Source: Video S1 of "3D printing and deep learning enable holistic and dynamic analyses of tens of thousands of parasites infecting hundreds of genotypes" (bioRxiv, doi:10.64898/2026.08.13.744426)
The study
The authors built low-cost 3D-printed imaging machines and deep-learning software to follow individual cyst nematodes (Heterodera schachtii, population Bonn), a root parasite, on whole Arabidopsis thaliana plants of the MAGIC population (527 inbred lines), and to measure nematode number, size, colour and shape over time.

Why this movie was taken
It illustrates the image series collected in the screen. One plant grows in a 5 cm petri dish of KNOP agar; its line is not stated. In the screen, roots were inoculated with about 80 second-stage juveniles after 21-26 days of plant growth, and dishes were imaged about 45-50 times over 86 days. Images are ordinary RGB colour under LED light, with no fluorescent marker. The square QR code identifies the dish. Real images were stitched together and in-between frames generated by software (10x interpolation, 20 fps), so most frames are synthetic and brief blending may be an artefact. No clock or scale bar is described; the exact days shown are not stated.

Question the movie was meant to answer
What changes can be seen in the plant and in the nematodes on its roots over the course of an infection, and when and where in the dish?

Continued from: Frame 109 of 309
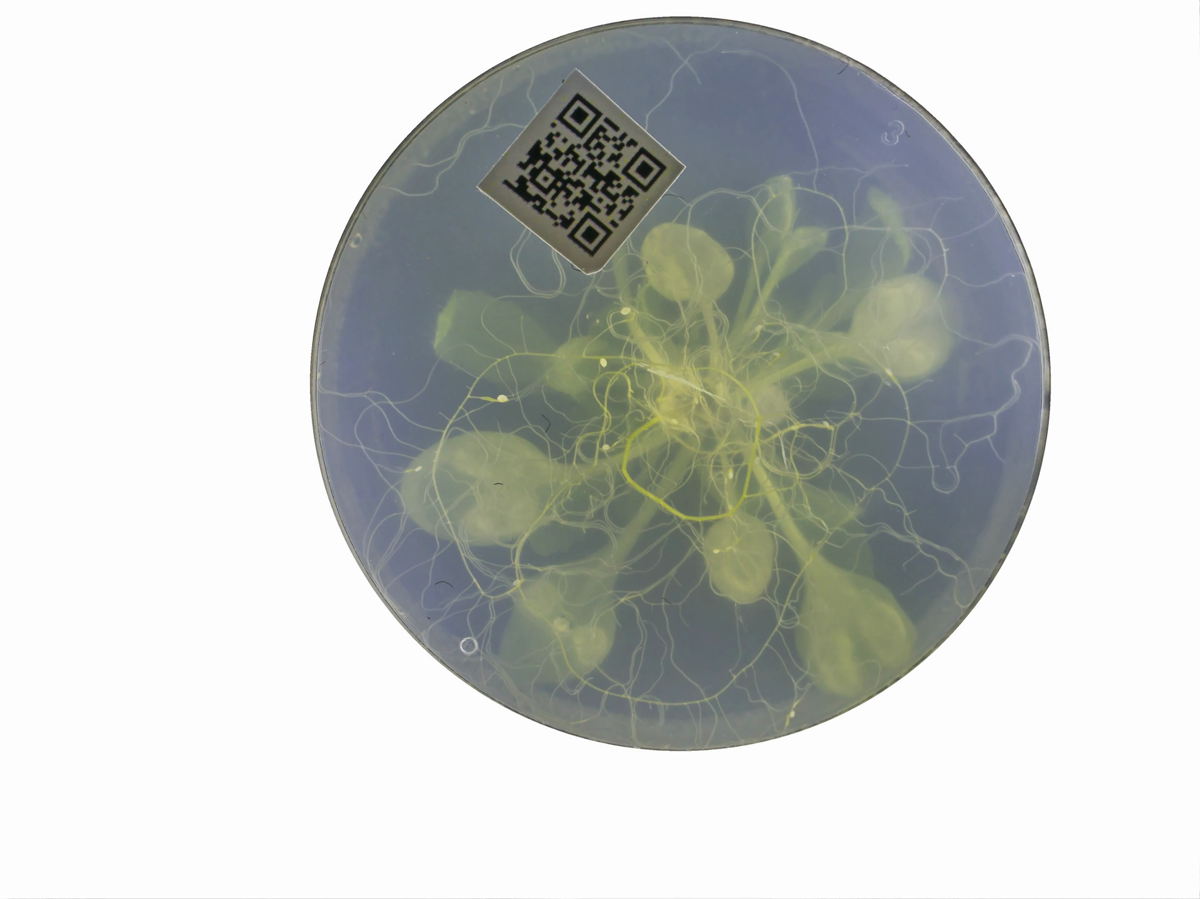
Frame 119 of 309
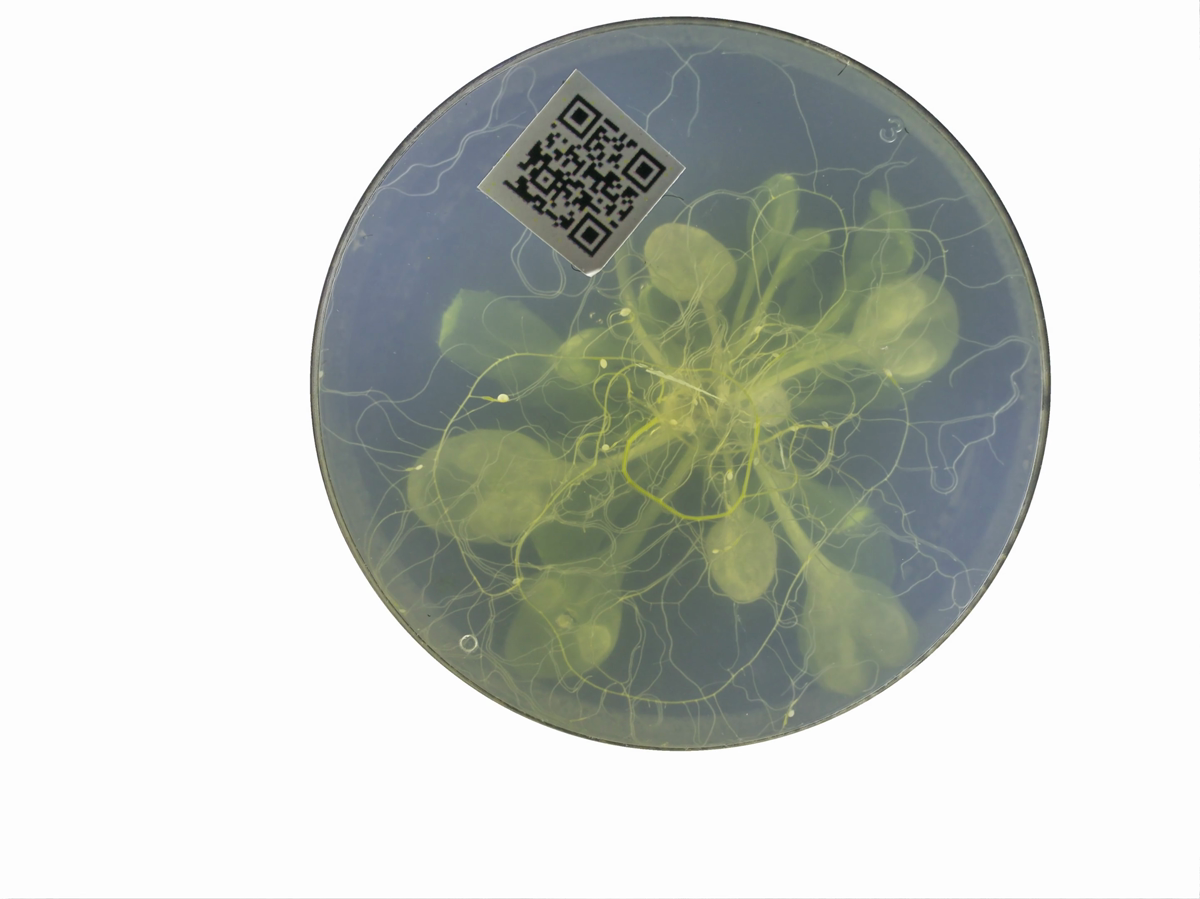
The nematodes continue to fatten while the host keeps its leaves green. The body on the side root reaches about 0.82 by 0.57 mm and is now nearly globular, and those near the lower rim and at the rim on the crown's other side also enlarge. The one on the long root grows only slightly, so females on the same root system are at different stages. None has tanned, and steady growth shows that at least these syncytia still deliver food.

The large leaf on the far side of the crown regains a distinct green margin midway through the interval, as a green cast returns to the dish. Tissue that had lost its chlorophyll would not recover so abruptly, so this supports the earlier reading against chlorosis; leaf movement or changed contact with the agar probably adds to the effect. The young blade behind that leaf looks broader late on, and a leaf tip near the long lower petiole brightens. Expansion could contribute, but both may simply have moved closer to the agar.

The main root layout holds. The loose dark curls have vanished again, as expected of fibres.

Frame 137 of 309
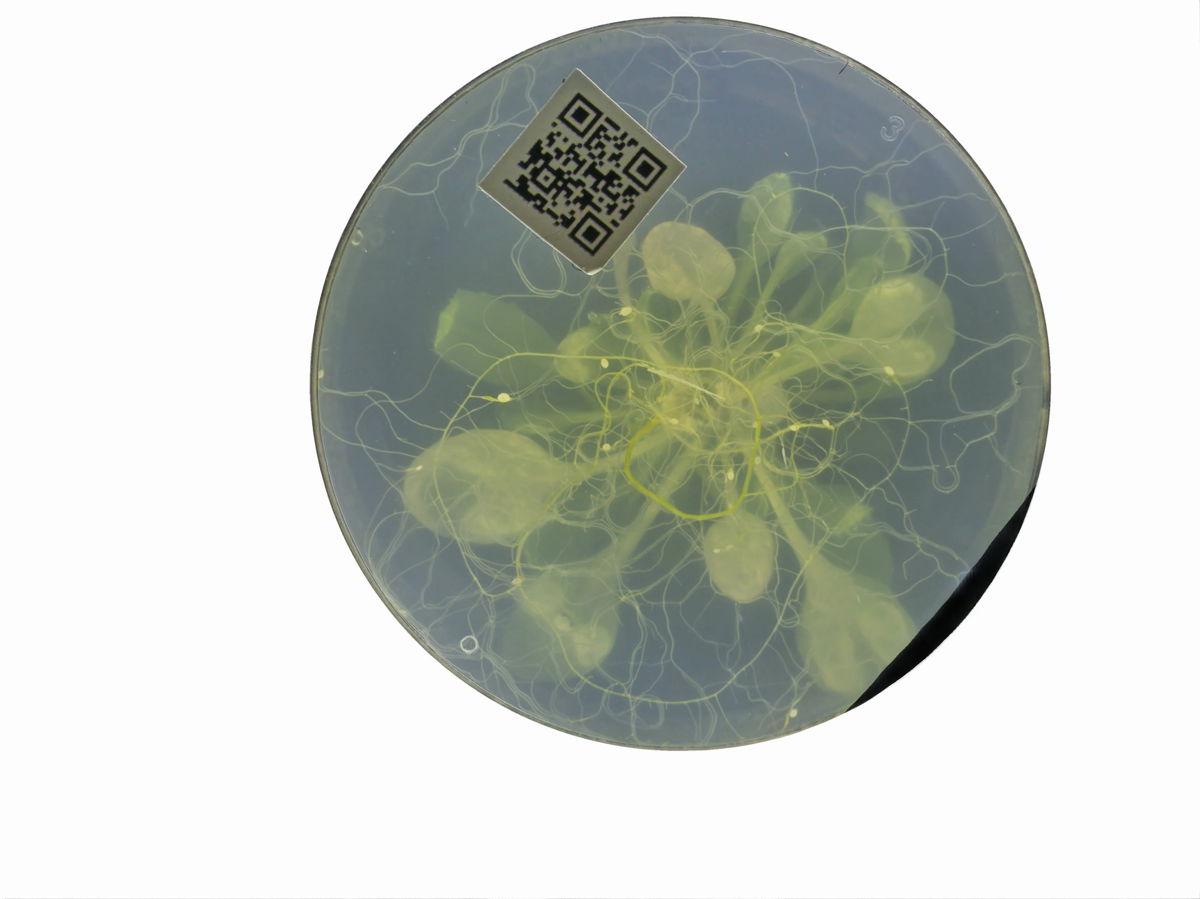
More of the parasites are now visibly filling out. On the crown side opposite the first clear group, small bodies that were faint dots have become distinct pale ovals: one over the blade of a large leaf, and others on roots beside the crown. Those at the rim enlarge too. They swell gradually while staying in place, as expected of sedentary nematodes drawing on working syncytia, and probably established later or fed more slowly than the first group. Growth in that group is slowing: the body on the side root still gains about a tenth in length and width, to 0.9 by 0.64 mm, while the one on the long root barely changes. None has tanned, so I see no cysts, and the sex of the smaller ones is uncertain.

The host now appears to be losing chlorophyll in some leaves. The round blade by the tag, the one below the crown and the large leaf beyond the looping root turn beige from mid-interval, while young blades in the same frames stay green. This weakens my earlier reading that colour shifts were only a dish-wide cast. Normal ageing of older leaves, nutrient limitation or nematode demand could each contribute. A missing image corner hides some rim roots.

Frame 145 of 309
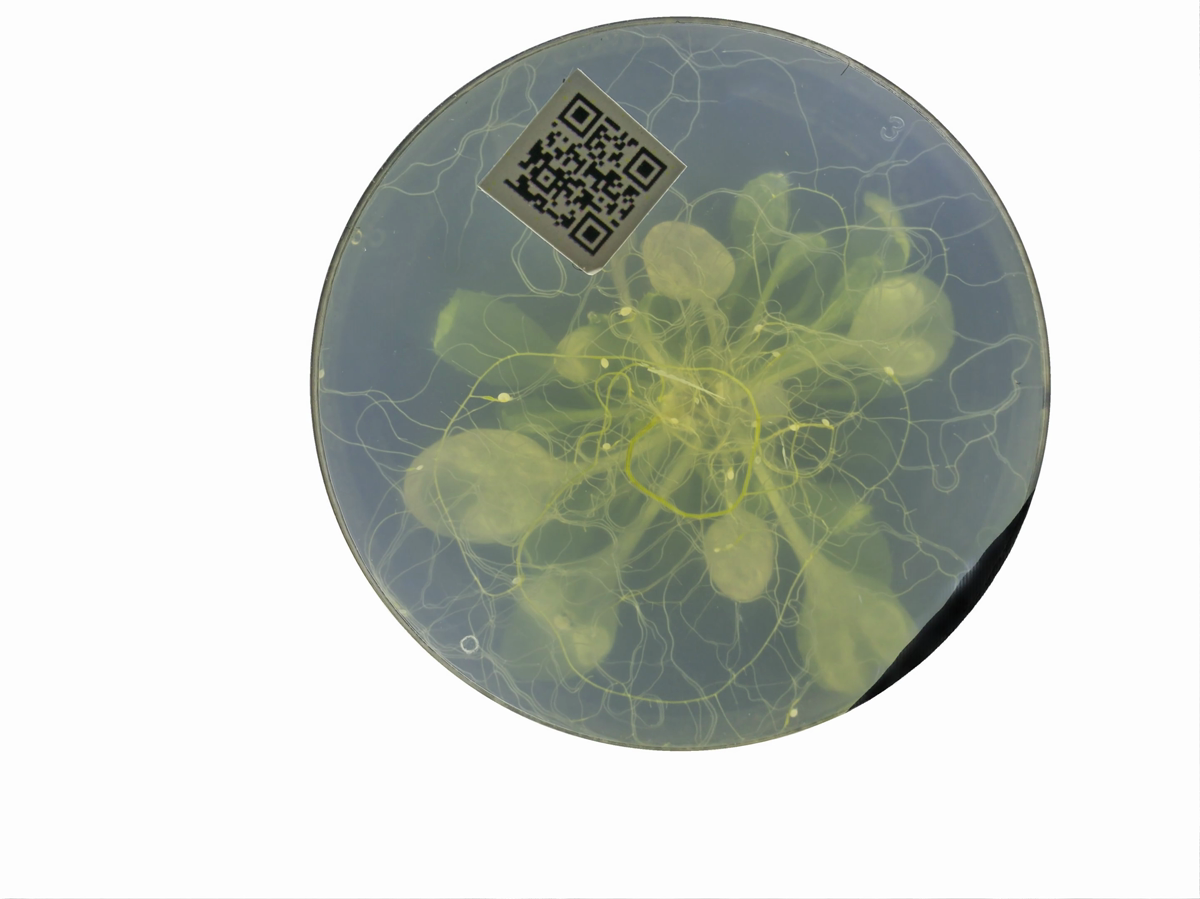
Host and parasites change little over this interval, which spans about one real imaging step. The pale ovals beside the crown, on the long curved root and over the large leaf keep their size, place and smooth outline. The later group that had just filled out shows no further resolvable growth. Sedentary females add volume over days by drawing on their syncytia, so a pause this short does not mean that feeding has stopped. None has darkened, so I still see no female dying and tanning into a cyst.

The older, rounder leaves stay beige while young blades stay green, even as the dish's tint swings greener and back. That persistence supports real chlorophyll loss, probably with nitrogen being moved to younger leaves. Contact with the agar could still exaggerate it, since these blades appear to lie closest to it. The root layout also holds, though the shifting missing corner keeps rim growth there unreadable.

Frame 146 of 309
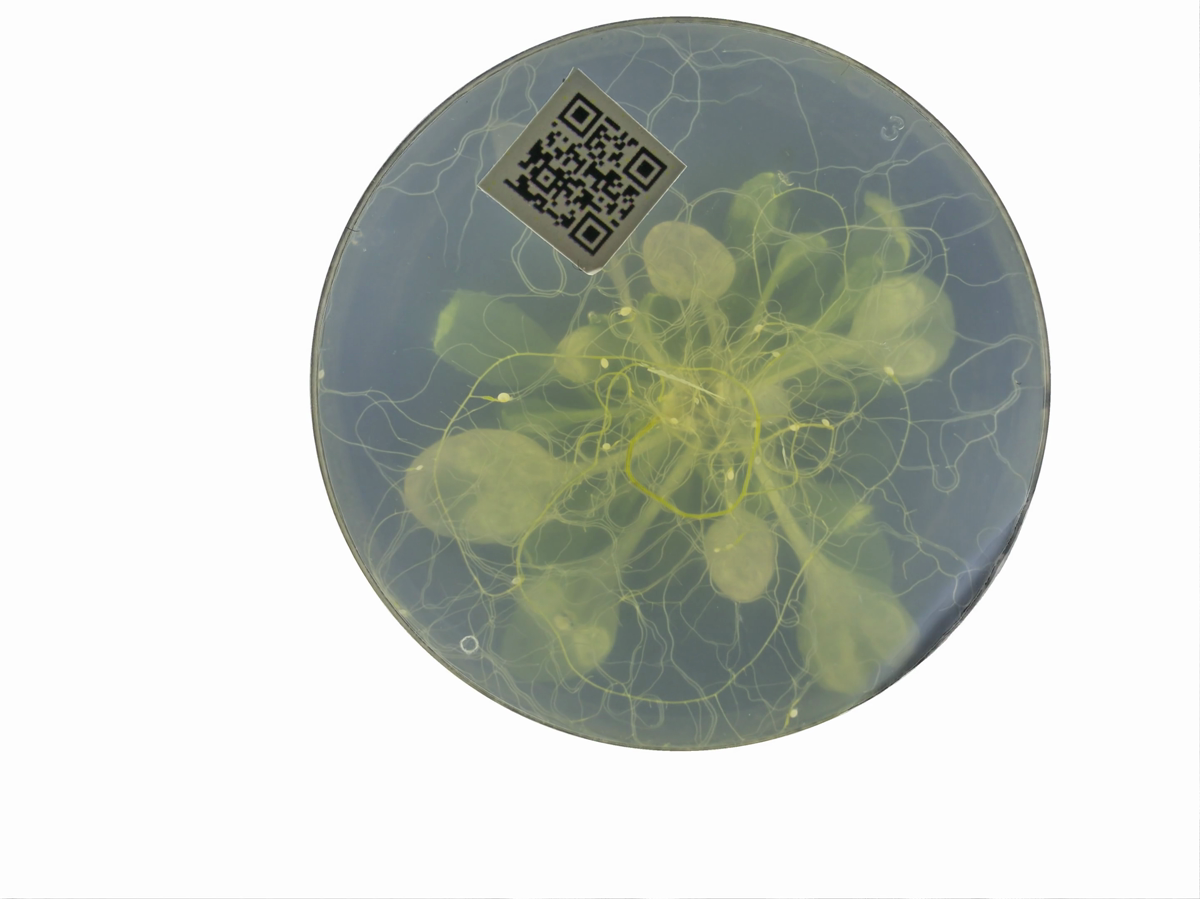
Neither parasite nor host visibly changes over this single step, which covers far less time than a female needs to swell measurably. The pale ovals keep their size, place and colour, as sedentary nematodes still feeding would, and none has tanned into a cyst. Two of them sit close together on one short root beside the crown. They probably feed from separate syncytia but compete for the same local phloem supply. Another pale oval, already present in the previous frame, lies on a root at the rim far from the crown, so at least one juvenile probably established on peripheral root tissue.

Fine roots now appear along the rim beyond the large lower leaf, but only because the missing image corner has filled in; they are not new growth. The older leaves remain beige and the young ones green, so the apparent chlorophyll loss neither advances nor reverses here.

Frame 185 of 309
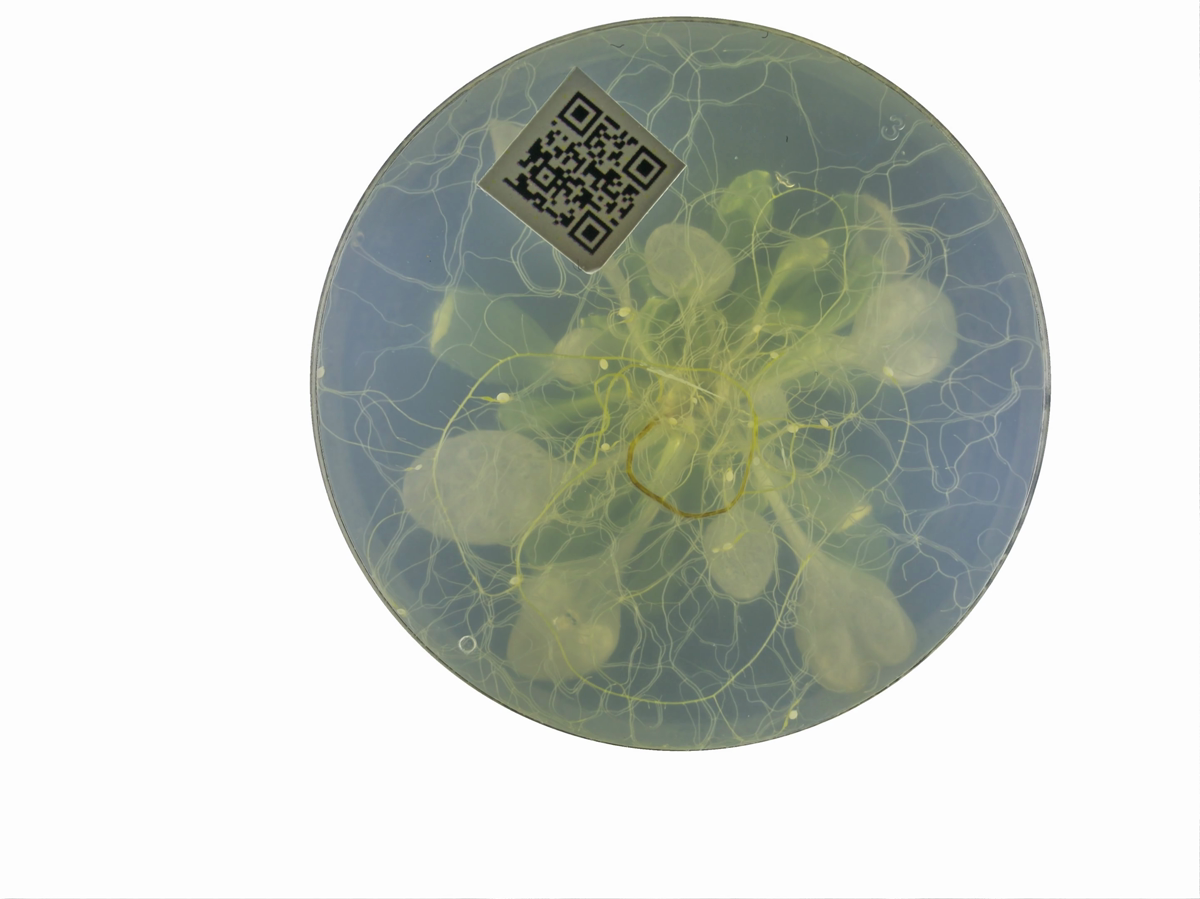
The host is withdrawing from its older tissue while its parasites persist. Chlorophyll loss spreads from the rounder old leaves to more large blades: the two nearest the lower rim pale by mid-interval, then the large leaf on the far side of the crown and the blade behind it fade late. Shifting tint exaggerates this, but neighbouring young leaves stay green, so senescence is probably advancing as nitrogen moves to younger tissue. Age, depleted agar and parasite demand remain inseparable.

The thick looping root by the crown also browns, first along one side early in the interval, then around most of the loop. Its shape holds, so the tissue is discolouring rather than collapsing. Oxidised phenolics and suberin laid down in an ageing or injured root could explain it; I see no cluster of females there to implicate nematodes directly.

The first females by the crown have nearly stopped growing, at about 0.75 to 0.9 mm long, and are probably close to full size. Later ones still enlarge: the one at the rim reaches about 0.8 by 0.5 mm, and one of the pair on the short root beside the crown broadens. So growth ends female by female rather than all at once with the leaves' decline. None tans. A pale leaf tip also emerges beside the tag.

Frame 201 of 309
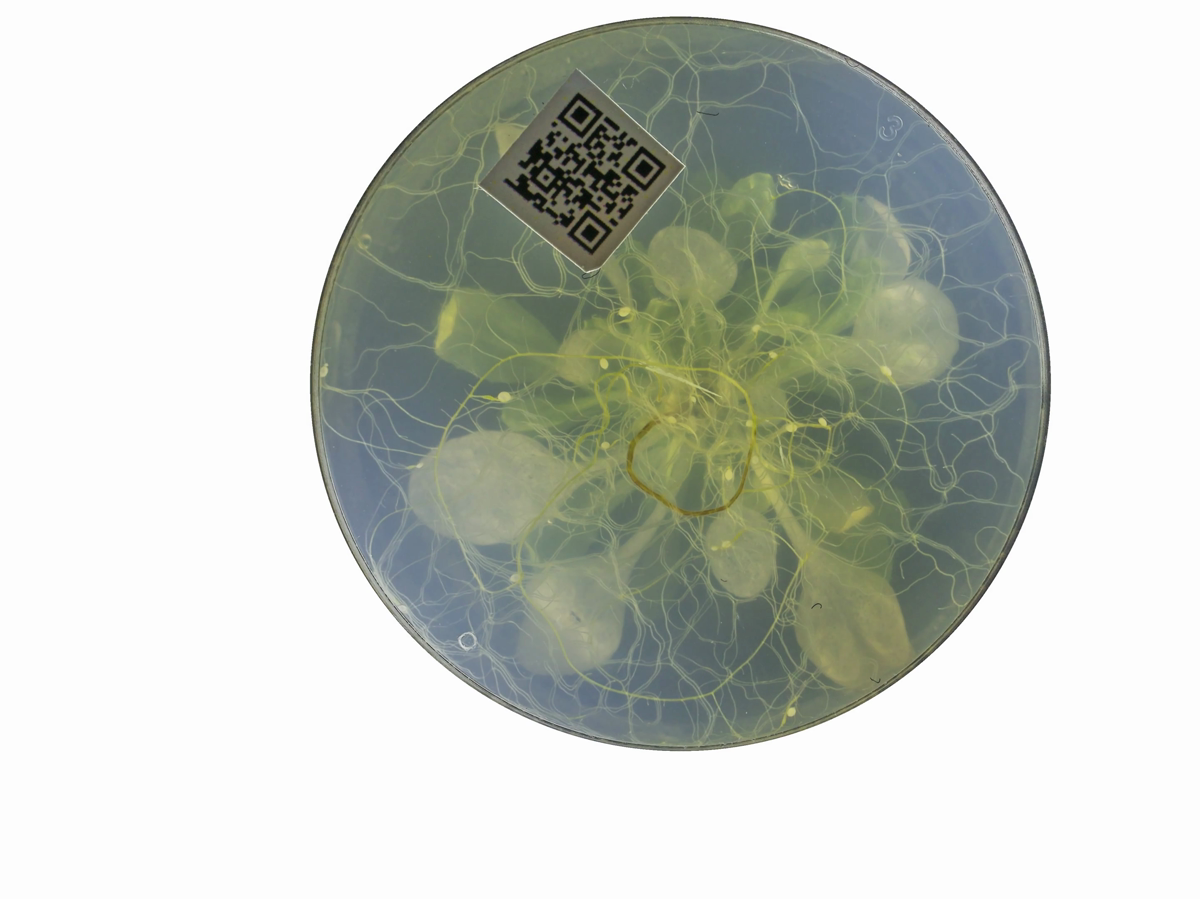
One female may be entering its reproductive stage, while the rest of the infection holds steady. Against the narrow end of the female at the rim beyond the left-hand curve of the long root, a small pale knob appears early in the interval and stays. It could be the gelatinous matrix that, in other work, cyst nematode females exude around some of their eggs; a second small nematode is also possible, and eggs cannot be resolved. The other females beside the crown, on the side root and near the rim keep their positions with little growth and no tanning. The pale body at the edge of the round leaf on the far side of the crown sharpens late on, but it was already there, so better contrast explains this as well as swelling does. The pale ring near the rim on the tag side is part of the dish, not a parasite.

The older blades stay beige beside green young leaves, supporting lasting chlorophyll loss. The lower leaf on the far side loses its notched outline, probably by shifting against the agar. Fine roots still extend in the agar beside the tag. The looping root stays brown without collapsing or spreading its discolouration clearly to neighbouring roots, so the damage or ageing appears local.

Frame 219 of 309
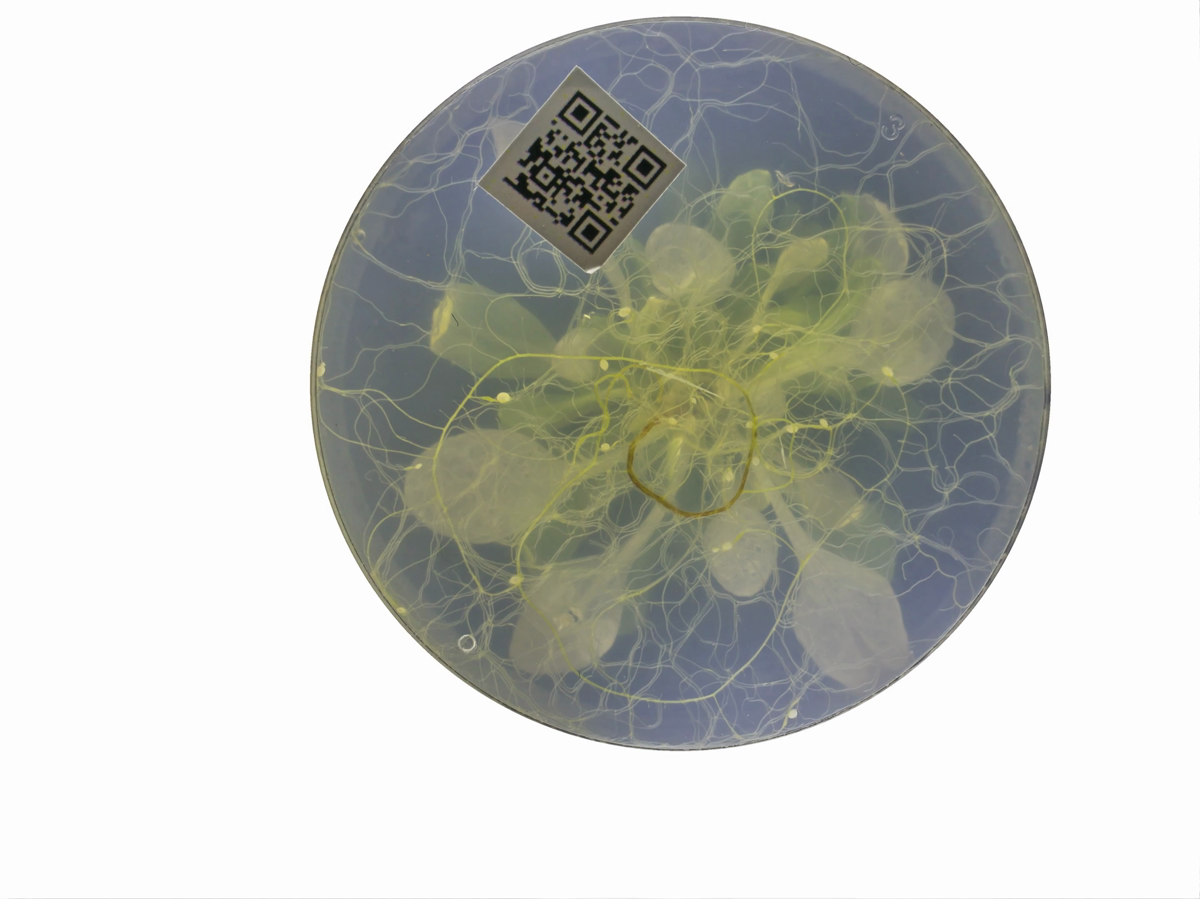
Most of the host's older leaves hold their depleted state, while at least one younger leaf probably begins to fade. The large blades by the lower rim and the tip beside the tag turn greyer, but so does the agar as the dish shifts to a bluer cast, and they are no paler relative to the young leaves than before. By contrast, the small spoon-shaped leaf on the far side loses green from mid-interval while the young leaf behind it stays green under similar light, so senescence may be reaching younger tissue.

The long curved root and the thicker roots around the crown look yellower late in the interval, while most peripheral roots stay pale. Phenolics or suberin in ageing tissue could explain this, although lighting contributes. The looping root stays brown and intact.

The established females hold their positions without resolvable swelling or tanning, and the rim female keeps its pale knob. A faint pale streak becomes visible on roots pressed against the rim beside the tag; it could be a young nematode, but it is too small and too close to the dish wall to be sure. Fine roots go on filling the agar.

